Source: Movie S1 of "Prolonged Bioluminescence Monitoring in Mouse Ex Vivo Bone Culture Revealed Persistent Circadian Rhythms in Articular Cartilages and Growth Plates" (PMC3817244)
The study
The authors culture bones from PER2::Luciferase knock-in mice, record their light output over long periods, image where in the femur the light comes from, and test how forskolin and dexamethasone act on the bone clock.

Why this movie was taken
It is the high-magnification imaging of the distal femoral end, with articular cartilage, growth-plate (epiphyseal) cartilage and mineralized bone in view. The bone came from a 16.5-week-old mouse (heterozygous or homozygous not stated) and was cultured for 6 days before imaging; for synchronization, bones got 10 µM forskolin for 1 h, then fresh medium. Single greyscale panel: brightness is luciferase light from the PER2::Luc fusion protein (luciferin in the medium), captured by a sensitive CCD camera; there is no bright-field image. One image per hour; printed clock (hours:minutes:seconds) runs from about 1 h to 95 h. The grey bar at right has no values; no scale bar. The frames carry no anatomical labels.

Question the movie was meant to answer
Where in the distal femur does PER2::Luc light come from, and how does it change over several days?

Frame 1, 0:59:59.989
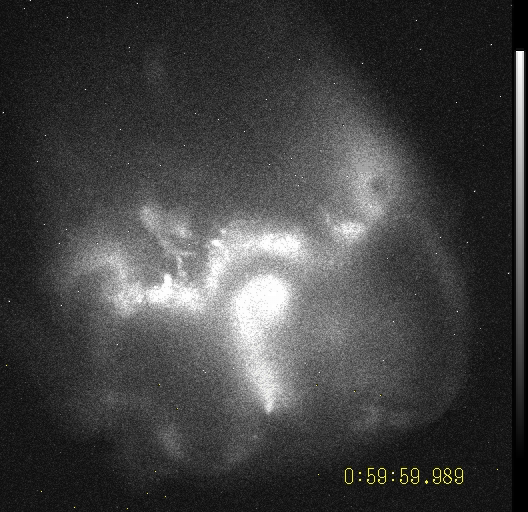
The distal end of a mouse femur is being kept alive in culture, with chondrocytes in the growth plate and articular cartilage, and osteoblasts, osteocytes and marrow-derived cells in and around mineralized bone. In clock-bearing cells generally, CLOCK:BMAL1 drives *Per* and *Cry*; PER and CRY proteins build up, repress their own transcription and are degraded, giving a cycle of about 24 h. Light from PER2::Luc therefore tracks PER2 protein where cells are living and luciferin and oxygen reach them. Forskolin raises cAMP, which through CREB can induce *Per* and bring scattered cellular clocks into a common phase. The experiment asks which tissues carry this rhythm, and whether it persists without signals from the brain or circulation.

After six days in culture, the cells still make PER2, but very unevenly. A stepped, undulating band crossing the bone end glows strongly and is probably the growth plate. A separate tapering region between the condyles is brightest, possibly cartilage or attached soft tissue of the notch; it is saturated, so its true level is hidden. A faint rim on one condyle may be articular cartilage. The shaft side is dim, through fewer reporting cells, lower PER2 or light blocked by mineral. One time point cannot reveal phase.

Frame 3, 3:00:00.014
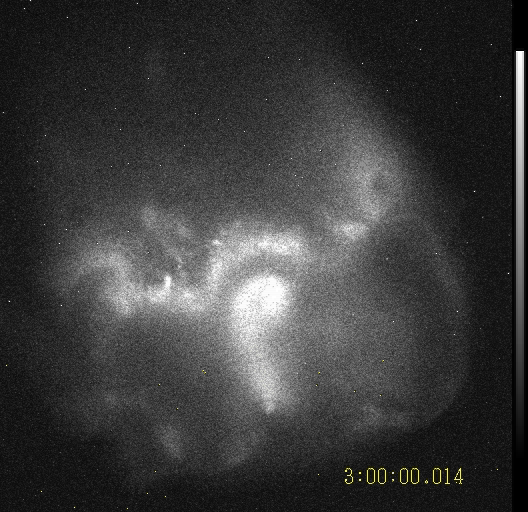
PER2 is now being lost faster than it is made across the bone end. Light falls step by step over these two hours, by a similar 13-17% in the growth-plate band, the unsaturated notch tail and the patch beside the shaft. In other cells, casein kinase 1 phosphorylates PER2 and marks it for proteasomal destruction; if PER:CRY is also holding *Per2* transcription down here, the pool would drain over hours like this. That the regions decline together suggests similar phases, as expected if forskolin aligned their clocks.

A fading forskolin or medium-change response, or falling luciferin or oxygen, could also dim everything together, so only a later rise would favour a clock. The fine strands and knots on the shaft side of the plate, perhaps marrow or vessel-associated cells, lose light about twice as fast, roughly 27%, while a small hooked spot in the band stays bright. The notch head is still close to saturation, which masks part of its fall. The unchanged layout argues against cells moving or tissue being lost.

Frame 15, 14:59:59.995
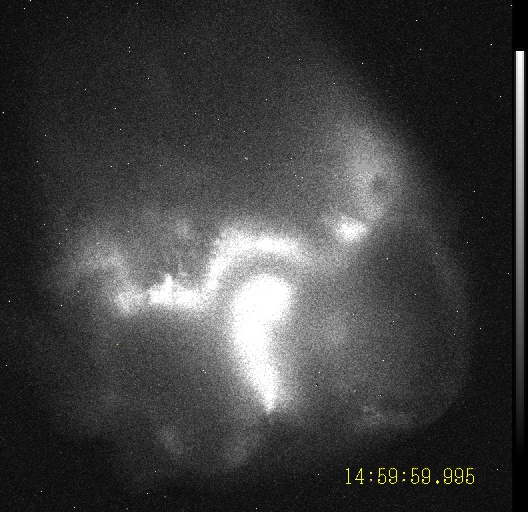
Cells in the growth-plate band and notch have passed a PER2 low point and are accumulating the protein again. Plate light bottoms out at about 6-8 h, turns upward by 9 h and climbs steeply to 15 h, well above its 3 h level. This recovery argues against steady loss of luciferin, oxygen or viability as the cause of the earlier fall. It fits a clock: once PER and CRY are degraded, CLOCK:BMAL1 can probably drive *Per2* again, and protein builds up over hours. One trough and rise do not yet establish a rhythm.

The notch reaches its low about an hour before the plate, though saturation now hides its amplitude, and its apparent widening is mostly glare rather than growth. The bright spot at the plate's edge and the patch beside the shaft rise by about half, and the band's far end by about a quarter, while the condyle rim and distal patches change little. The shaftward knots turn upward too, at about 7-9 h, and have regained 40-60% over their low. They remain dimmer than at 1 h while the plate's arch is already a little brighter than then, so a forskolin-induced burst may have added to their early glow, or their cells may be running late.

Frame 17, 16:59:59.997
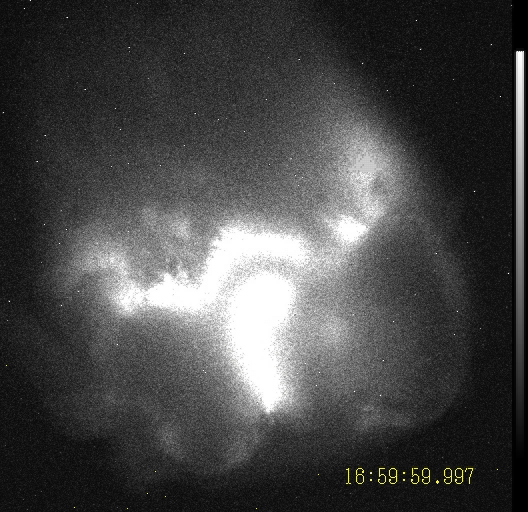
Cells in the growth-plate band and notch are still making PER2 faster than they destroy it, about 10 h after the trough. The central plate brightens at each hourly step and is now largely saturated, so a slowing of its rise could be hidden. In other clock cells, *Per2* mRNA leads the protein by several hours, and PER2 must assemble with CRY and enter the nucleus before repression takes hold. That delay could let protein keep rising even if transcription is already slowing.

The band's dimmer far end and the tissue beside the shaft brighten by over a fifth in these two hours, suggesting a similar phase with less reporter light reaching the camera. The knots just shaftward of the plate strengthen by nearly 30%, continuing their recovery from the low, though scattered light may contribute. The condyle rim gains only slightly. A dim gap, probably epiphyseal bone, still separates plate and notch, so these look like two distinct sources.

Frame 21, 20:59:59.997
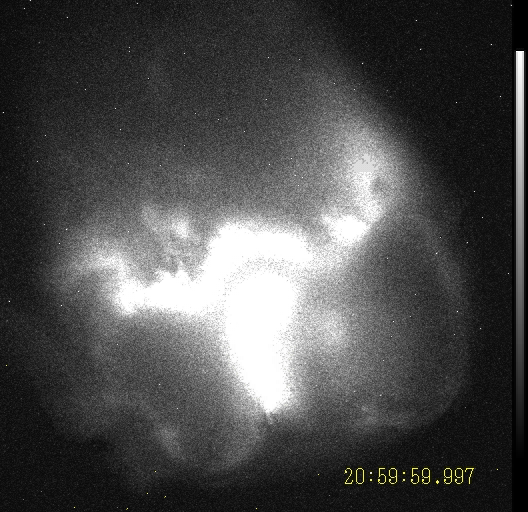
Cells in the growth plate and notch appear to be nearing their PER2 peak, with synthesis only slightly ahead of destruction. Light still climbs from 17 h, but the hourly gains shrink by 20-21 h, about 13-14 h after the trough. This is most credible in unsaturated tissue: the band's dimmer far end gains only slightly and the patch beside the shaft is almost level. Saturated cores could hide a plateau. PER:CRY is probably now entering nuclei and restraining CLOCK:BMAL1, so new *Per2* mRNA may already be falling while existing mRNA is still translated.

The knot and oblique strand just shaftward of the plate sharpen as they brighten, with dimmer tissue between them and the band. That favours local PER2-producing cells, perhaps marrow- or vessel-associated, over scattered light, and shows that their early glow was not just a transient forskolin response. The condyle rim changes little. The narrowing gap between plate and notch is mostly glare, not tissue joining.

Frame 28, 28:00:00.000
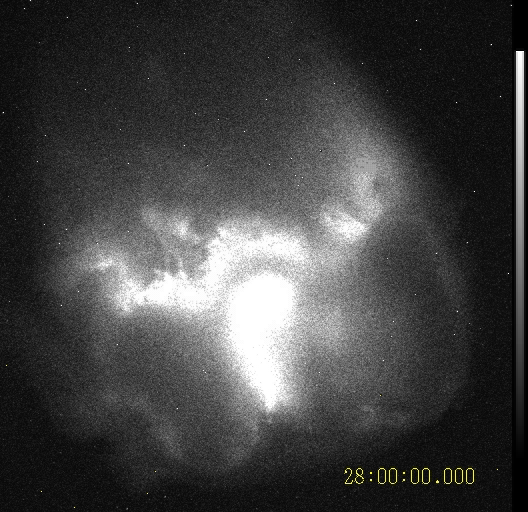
Cells in the growth plate and notch have passed their PER2 peak and now lose the protein faster than they make it. Light levels off at about 21-22 h, some 14-15 h after the trough, then declines slowly to 25 h and more clearly by 28 h, when much of the plate is no longer saturated. No stimulus has been given since the forskolin pulse and medium change, so this turn is better explained by feedback: PER:CRY has probably shut down *Per2* transcription while phosphorylated PER2 is degraded. Fading substrate or health remains possible until light rises again.

The patch beside the shaft has lost about a quarter of its light by 28 h and the plate's bright edge spot falls too, suggesting shared phase. The shaftward knot and strands crest an hour or two later, at 23-24 h, and dim by only about an eighth, so their cells probably run slightly late. The dark gap between plate and notch widens again, supporting two separate sources. The condyle rim fades by about 15%. A small patch near the condyle's distal tip dims against its own surroundings after brightening into the peak, so some cells at the distal surface appear to cycle rather than merely catch scattered light.

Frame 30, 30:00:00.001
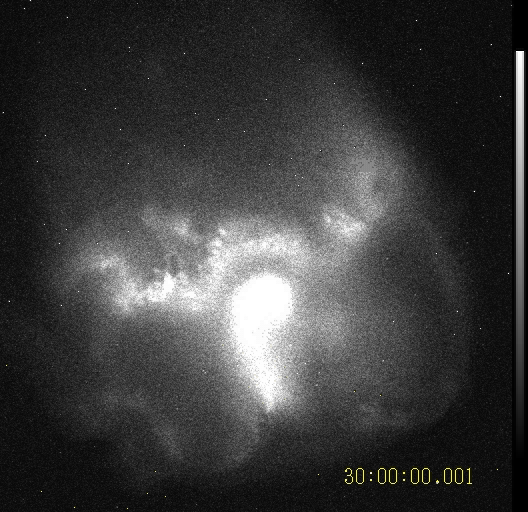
Growth-plate cells are now draining their PER2 quickly, and the fall has steepened since the slow start after the peak. Each hourly step removes light, so by 30 h nearly all of the band is below saturation. With PER:CRY probably still holding *Per2* transcription down and little new mRNA to translate, degradation would dominate. The notch also declines, shown by its shrinking margins and narrowing tail, but its saturated core hides how far.

The first trough came at 6-8 h, so a fall still under way at 30 h puts the next at least 22-24 h later, compatible with a circadian cycle. A renewed rise is still needed to confirm it.

As glare recedes, the plate breaks into bright beads, probably clusters of chondrocytes or gaps in overlying mineral. The same hooked spot outlasts its neighbours as in the first decline, suggesting a stable local difference in reporter cells or light escape. The shaftward knot now fades clearly too, so any delay there is no more than an hour or two. The condyle rim barely changes.

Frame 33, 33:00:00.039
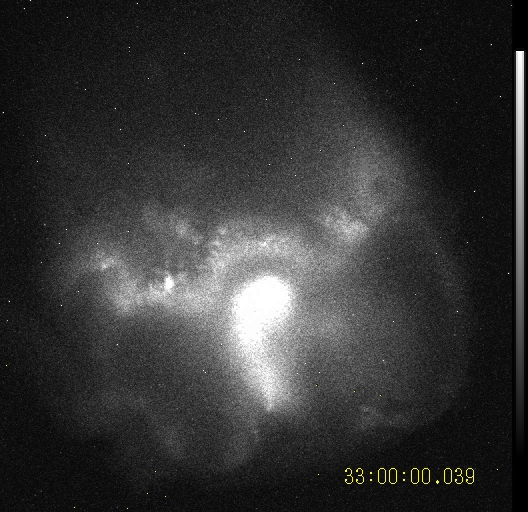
PER2 loss continues throughout the bone end but is starting to slow, so growth-plate cells are probably approaching their second trough. The plate loses about 7% of its light per hour to 32 h and about 5% in the last hour, leaving a faint beaded band. As the pool shrinks, less PER2 is lost per hour even at a constant degradation rate, and weakening PER:CRY repression may already be letting some *Per2* transcription resume. No rise is visible yet.

The notch tissue follows: its tapering tail drops out of saturation, while its broad head stays clipped, so the two ends cannot be compared in amplitude. The shaftward knot and the patch beside the shaft fade on much the same schedule, supporting broadly shared phase about a day after the first trough.

With light still falling at 33 h, the next trough must come more than 25 h after the first, but forskolin and fresh medium may have shaped that early one, so this is not yet a reliable period. The hooked spot remains bright as its surroundings fade.

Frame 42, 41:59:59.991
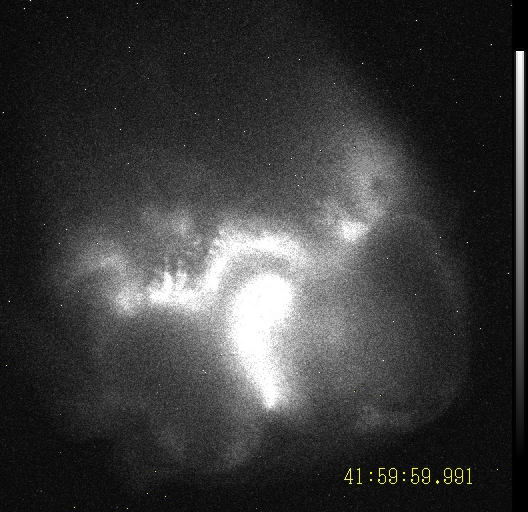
Growth-plate and notch cells have passed a second PER2 low and are rebuilding the protein, with no new stimulus. Plate light drains to about 35-36 h, hardly changes by 37 h, is clearly rising by 39 h and climbs steeply by 41-42 h. The second recovery makes fading viability or substrate a poor explanation and strongly supports a self-sustaining clock: with PER:CRY depleted, CLOCK:BMAL1 is probably driving *Per2* again. The trough comes about 28-30 h after the first, though forskolin and fresh medium may have shifted that early low.

The notch tail and margin bottom out at about 36-37 h, no longer ahead of the plate and perhaps half an hour to an hour behind it. The hooked spot finally dims to a low at 37 h before rising, so its cells cycle too, probably about an hour late. Beside it, fine parallel projections emerge toward the shaft, possibly chondrocyte columns or cells along primary trabeculae. The shaft-side patch rises, and the band's far end and the shaftward knot recover by about 40%. The condyle rim is only slightly clearer. The patch near the condyle's distal tip starts to gain on its surroundings again, supporting a local rhythm there.

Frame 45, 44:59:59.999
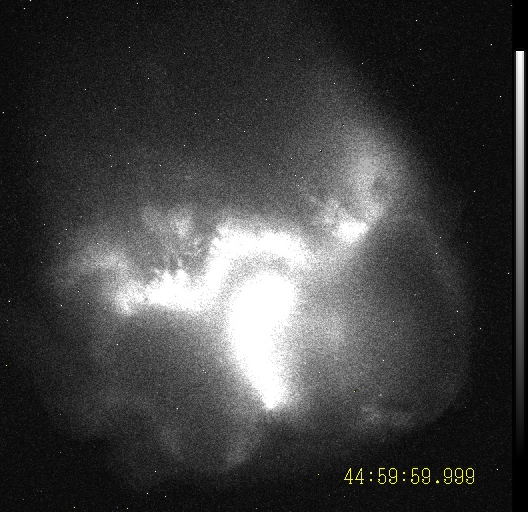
Growth-plate and notch cells are still making PER2 faster than they destroy it, about 8–10 h after the second trough. The plate brightens at each hourly step and its central arch is largely saturated by 45 h. A second climb to clipping, with no new forskolin or medium, shows the cells have kept their capacity to make PER2 and the rhythm has not collapsed, although milder damping would be hidden. CLOCK:BMAL1-driven *Per2* mRNA is probably still feeding translation, before PER:CRY repression reaches the protein pool.

Unsaturated tissue agrees: the patch beside the shaft, its bright edge spot and the band's far end all rise, so phase remains broadly shared. Just shaftward of the plate's step, the knot and fine specks also strengthen, perhaps osteoblasts or marrow cells among primary trabeculae. The hooked spot and its projections merge into the saturated band, so their lag can no longer be judged. The condyle rim changes little. The coming peak should give a better period estimate than the forskolin-affected first trough.

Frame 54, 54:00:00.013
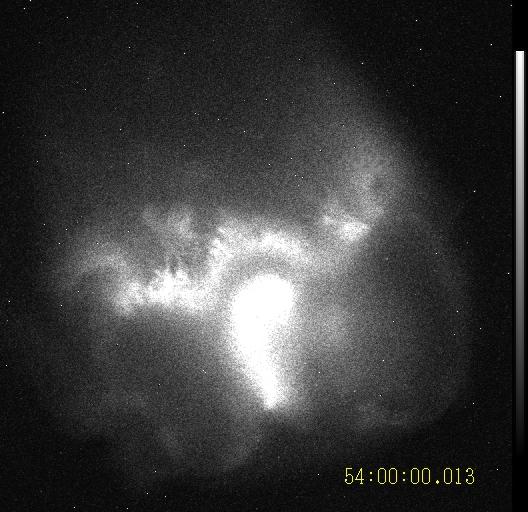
Growth-plate and notch cells have passed a second PER2 peak and are losing the protein again. Plate light still rises after 45 h, tops out at about 47-49 h, eases by 51 h and falls clearly by 53-54 h, when the arch breaks back into beads. The unsaturated patch beside the shaft follows the same course, so the turn is not a clipping artefact. With no new stimulus, PER:CRY has probably shut *Per2* transcription down again while degradation continues.

The first plateau began at 21-22 h, so the peaks lie roughly 26-27 h apart. This is a better period estimate than the 28-30 h between troughs, though hourly sampling and saturation keep it approximate.

The shaftward knot holds nearly level to 51 h, when the shaft-side patch has already lost about 8%, which again fits a lag of about an hour; by 54 h it has fallen almost as far. The condyle rim fades as well, but its faint light could be scattered from brighter tissue. The patch near the condyle's distal tip is firmer evidence: it stands out more from its surroundings near the peak and less by 54 h, so some distal-surface cells, possibly articular cartilage, probably run their own rhythm.

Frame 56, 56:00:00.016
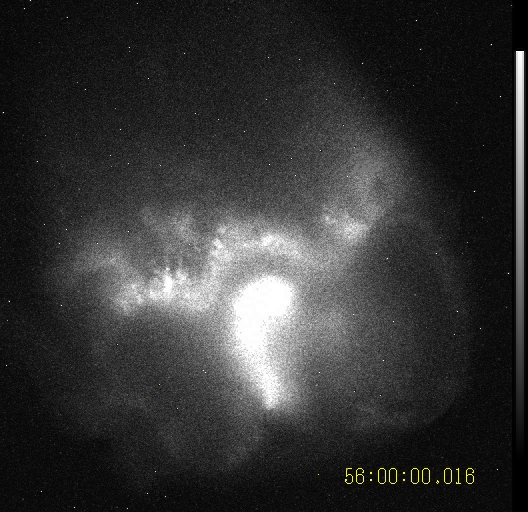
Growth-plate cells are now in the fast part of their second PER2 decline, with degradation well ahead of synthesis. Light falls at both hourly steps, and by 56 h most of the band is below saturation and reduced to separate beads. PER:CRY is probably still repressing *Per2*, leaving little new mRNA to replace destroyed protein. The plate described at 30 h had reached much the same state, so matching the two falls gives a period near 26 h, in line with the peaks and less affected by clipping.

The hooked spot and its shaftward projections again outlast their neighbours. That repetition points to a stable local trait, such as later phase, more reporter cells or easier light escape. The shaftward knot now fades clearly as well, so any lag there is small. The patch beside the shaft dims in step. In the notch, the margins shrink and the tail starts leaving saturation, while the head stays clipped. The condyle rim weakens only slightly.

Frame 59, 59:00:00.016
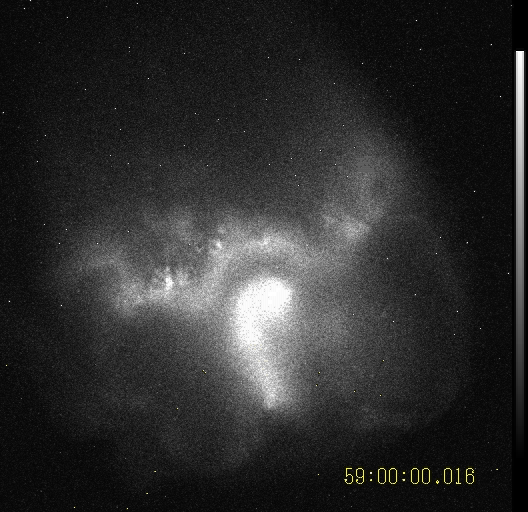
PER2 loss continues across the bone end but is slowing, so growth-plate cells are probably approaching a third trough. The plate dims most from 56 to 58 h and less by 59 h, leaving a faint arch with a few beads. Degradation removes less protein per hour as the pool shrinks, and *Per2* transcription may be starting to escape PER:CRY repression, although no rise is visible. The plate reached a similar state near 33 h, again about 26 h earlier.

In the notch, the tail falls well below saturation and even the head becomes speckled with unclipped pixels, whereas it stayed clipped at 33 h. Cells there are therefore losing PER2 too, and the lower level could reflect mild damping, substrate use or a small phase difference. The tail still loses about 7% in the last hour, when the plate's fall has nearly paused, so notch cells now trail the plate slightly if they differ at all.

The hooked spot shrinks but outlasts its neighbours, while the shaftward knot and the patch beside the shaft fade in step. The patch near the condyle's distal tip has almost merged into its surroundings, a deeper low than before.

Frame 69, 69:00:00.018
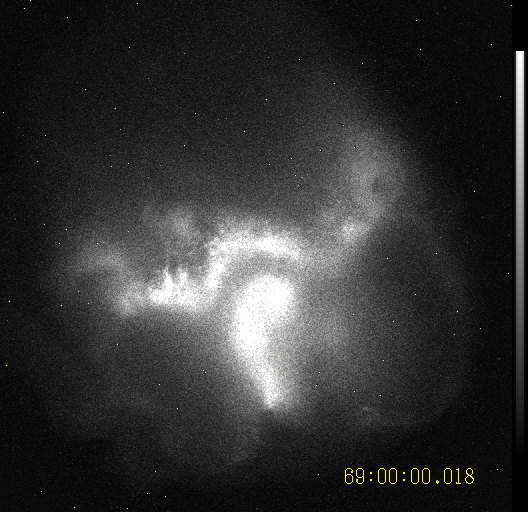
Growth-plate and notch cells have passed a third PER2 trough and are rebuilding the protein, still without a new stimulus. Plate light bottoms out at about 61-62 h, starts up by 64 h and climbs steeply to 69 h, when the arch begins to clip. With PER:CRY depleted, CLOCK:BMAL1 is probably driving *Per2* again. This low comes 25-27 h after the second, matching the peak spacing, so the longer first trough interval probably reflected forskolin and fresh medium.

The notch dims until about 62-63 h and brightens by 64 h, within an hour of the plate. Its lows are deepening, which points to a sinking baseline, perhaps from luciferin use or cell loss, rather than cells simply drifting out of phase.

The hooked spot is faintest at 63 h, as the neighbouring plate begins to rise, supporting a local lag of about an hour. The shaft-side patch and knot recover by about half, and the condyle rim only faintly. The patch near the condyle's distal tip does not regain its local contrast, so its cells have probably lost light output or synchrony while the plate keeps cycling.

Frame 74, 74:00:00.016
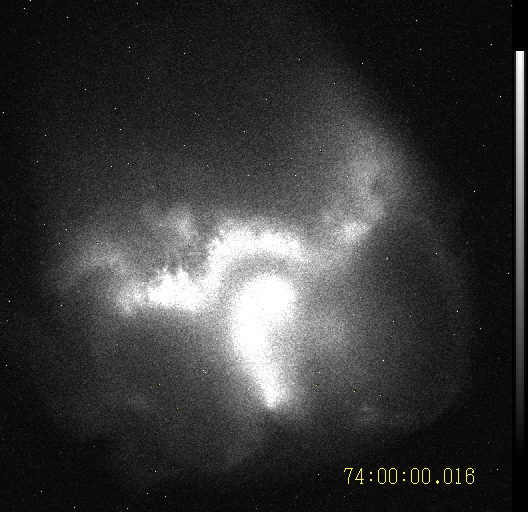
Growth-plate and notch cells are approaching a third PER2 peak, with synthesis still ahead of destruction but by a shrinking margin. Plate light rises clearly from 69 to 72 h and gains less by 73-74 h, about 12-13 h after the trough. The unsaturated patch beside the shaft and its bright edge spot also rise modestly, so clipping alone does not explain the slowing. PER:CRY is probably beginning to restrain CLOCK:BMAL1 while existing *Per2* mRNA is still translated. No fall is visible yet, but a crest around now would come roughly 26 h after the 47-49 h peak.

The parallel projections beside the hooked spot remain distinguishable at 74 h, whereas they merged into the saturated band by 45 h. This cycle therefore probably reaches a lower level, in line with the sinking lows; luciferin use, cell loss or weakening synchrony could each contribute. The shaftward knot brightens in step, keeping phase broadly shared, while the condyle rim barely changes.

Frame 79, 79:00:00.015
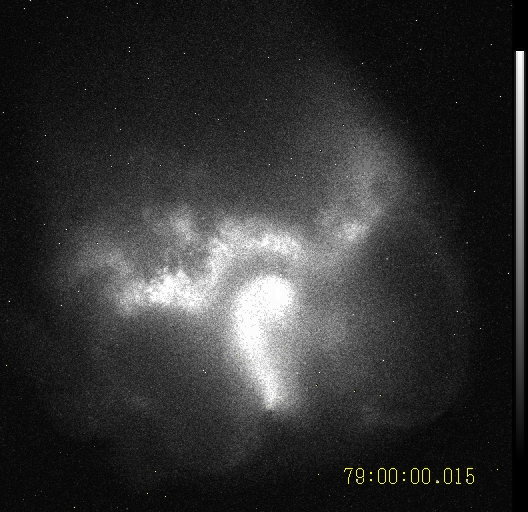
Growth-plate and notch cells have passed their third PER2 peak, and destruction now outpaces synthesis. Plate light is nearly flat at 74-75 h, eases by 76-77 h and falls clearly by 78-79 h, when the arch drops largely out of saturation and breaks into beads again. This crest follows the last by about 26-27 h. With no new stimulus, three peaks at this spacing strongly support a clock running within the bone itself, with PER:CRY probably having shut *Per2* transcription down again.

The arch dims sooner than the plate segment carrying the hooked spot and projections, consistent with that local lag, though the segment may simply contain more reporter. The shaftward knot again crests about an hour late and loses least light among the unsaturated regions, about a tenth by 79 h, whereas the patch beside the shaft is among the earliest to turn and loses about a fifth. The notch narrows and its tail starts to leave saturation, at an earlier stage of decline than in the previous cycle, which fits a sinking overall level. The condyle rim barely changes, so rhythm in probable articular cartilage there remains unproven.

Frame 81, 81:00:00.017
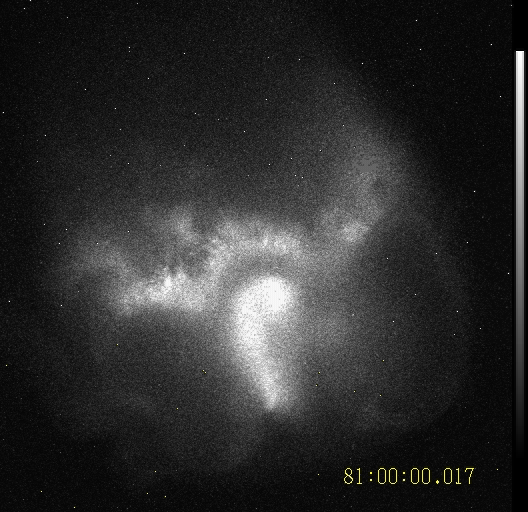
Growth-plate cells are now in the fast part of their third PER2 decline, with degradation well ahead of synthesis. Light drops at both hourly steps, and by 81 h almost the whole band is below saturation. PER:CRY is probably still holding *Per2* transcription down, so little new mRNA replaces the protein being destroyed. The plate was in a similar state at 56 h and at 30 h, a spacing of about 25-26 h; matching by brightness makes this cycle look slightly early if the overall level is sinking.

The notch supports that sinking level: its tail is already largely unclipped and its head is becoming speckled, a state not noted until 59 h last time. Only 22 h separates them, too short to fit the other timings, so lower output is likelier than a faster clock.

The hooked spot and its projections outlast their neighbours for a third time, confirming a stable local trait. The shaftward knot and the patch beside the shaft now lose light as fast as the plate, about 15% in two hours.

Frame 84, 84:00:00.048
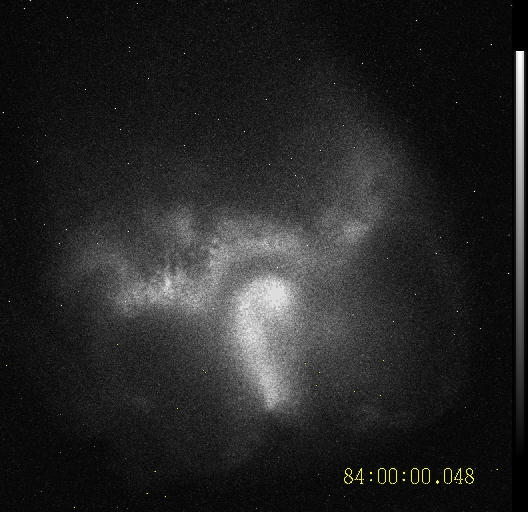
Growth-plate cells are still losing PER2 faster than they make it and are probably nearing a fourth trough. Their light falls by nearly a quarter from 81 to 84 h, leaving a faint arch whose beads have almost faded out. PER:CRY is probably still limiting *Per2* transcription while degradation drains the remaining pool. The plate looked similar at 59 h and 33 h, so the roughly 25-26 h spacing persists, although a sinking baseline makes brightness matching imprecise. No renewed rise is visible.

Notch cells decline too: the tail dims by about 14%, and the head, clipped through most of the earlier record, now lies wholly below saturation, so the loss of PER2::Luc light there is plain to see. The camera's own fixed bright pixels keep their level, so this dimming comes from the tissue rather than from a change in display.

The hooked spot weakens but still outlasts its neighbours, while the shaftward knot and the patch beside the shaft fall in step with the plate, arguing against marked regional desynchrony.

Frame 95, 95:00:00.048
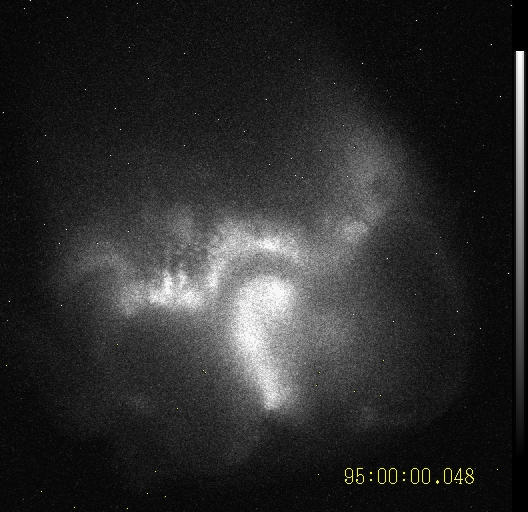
Growth-plate and notch cells have passed a fourth PER2 trough and are rebuilding the protein, still without a new stimulus. The arch is lowest at about 86-88 h, turns up by 89-91 h and climbs strongly by 95 h. CLOCK:BMAL1 is probably driving *Per2* again as PER:CRY repression lifts. This low follows the third by about 25-26 h, so the cycle has kept its period over the imaging run.

The notch bottoms out at about 87-88 h and then brightens along its length, close in phase to the plate. The hooked spot is lowest at about 87 h and recovers by 93 h with its projections, so its lag in this cycle is under an hour. The shaft-side patch gains about 55%, nearly as much as the arch, while the knot turns latest, at about 88 h, and gains 30-40%. The patch near the condyle's distal tip shows almost no local recovery.

The arch stays below saturation where it clipped a cycle earlier at a comparable stage; with the camera's fixed bright pixels steady, this is genuinely lower output. Over the whole record, growth plate and notch carry the clearest self-sustained rhythm, while the condyle rim, probably articular cartilage, remains too faint to judge. The fourth peak lies beyond this frame.

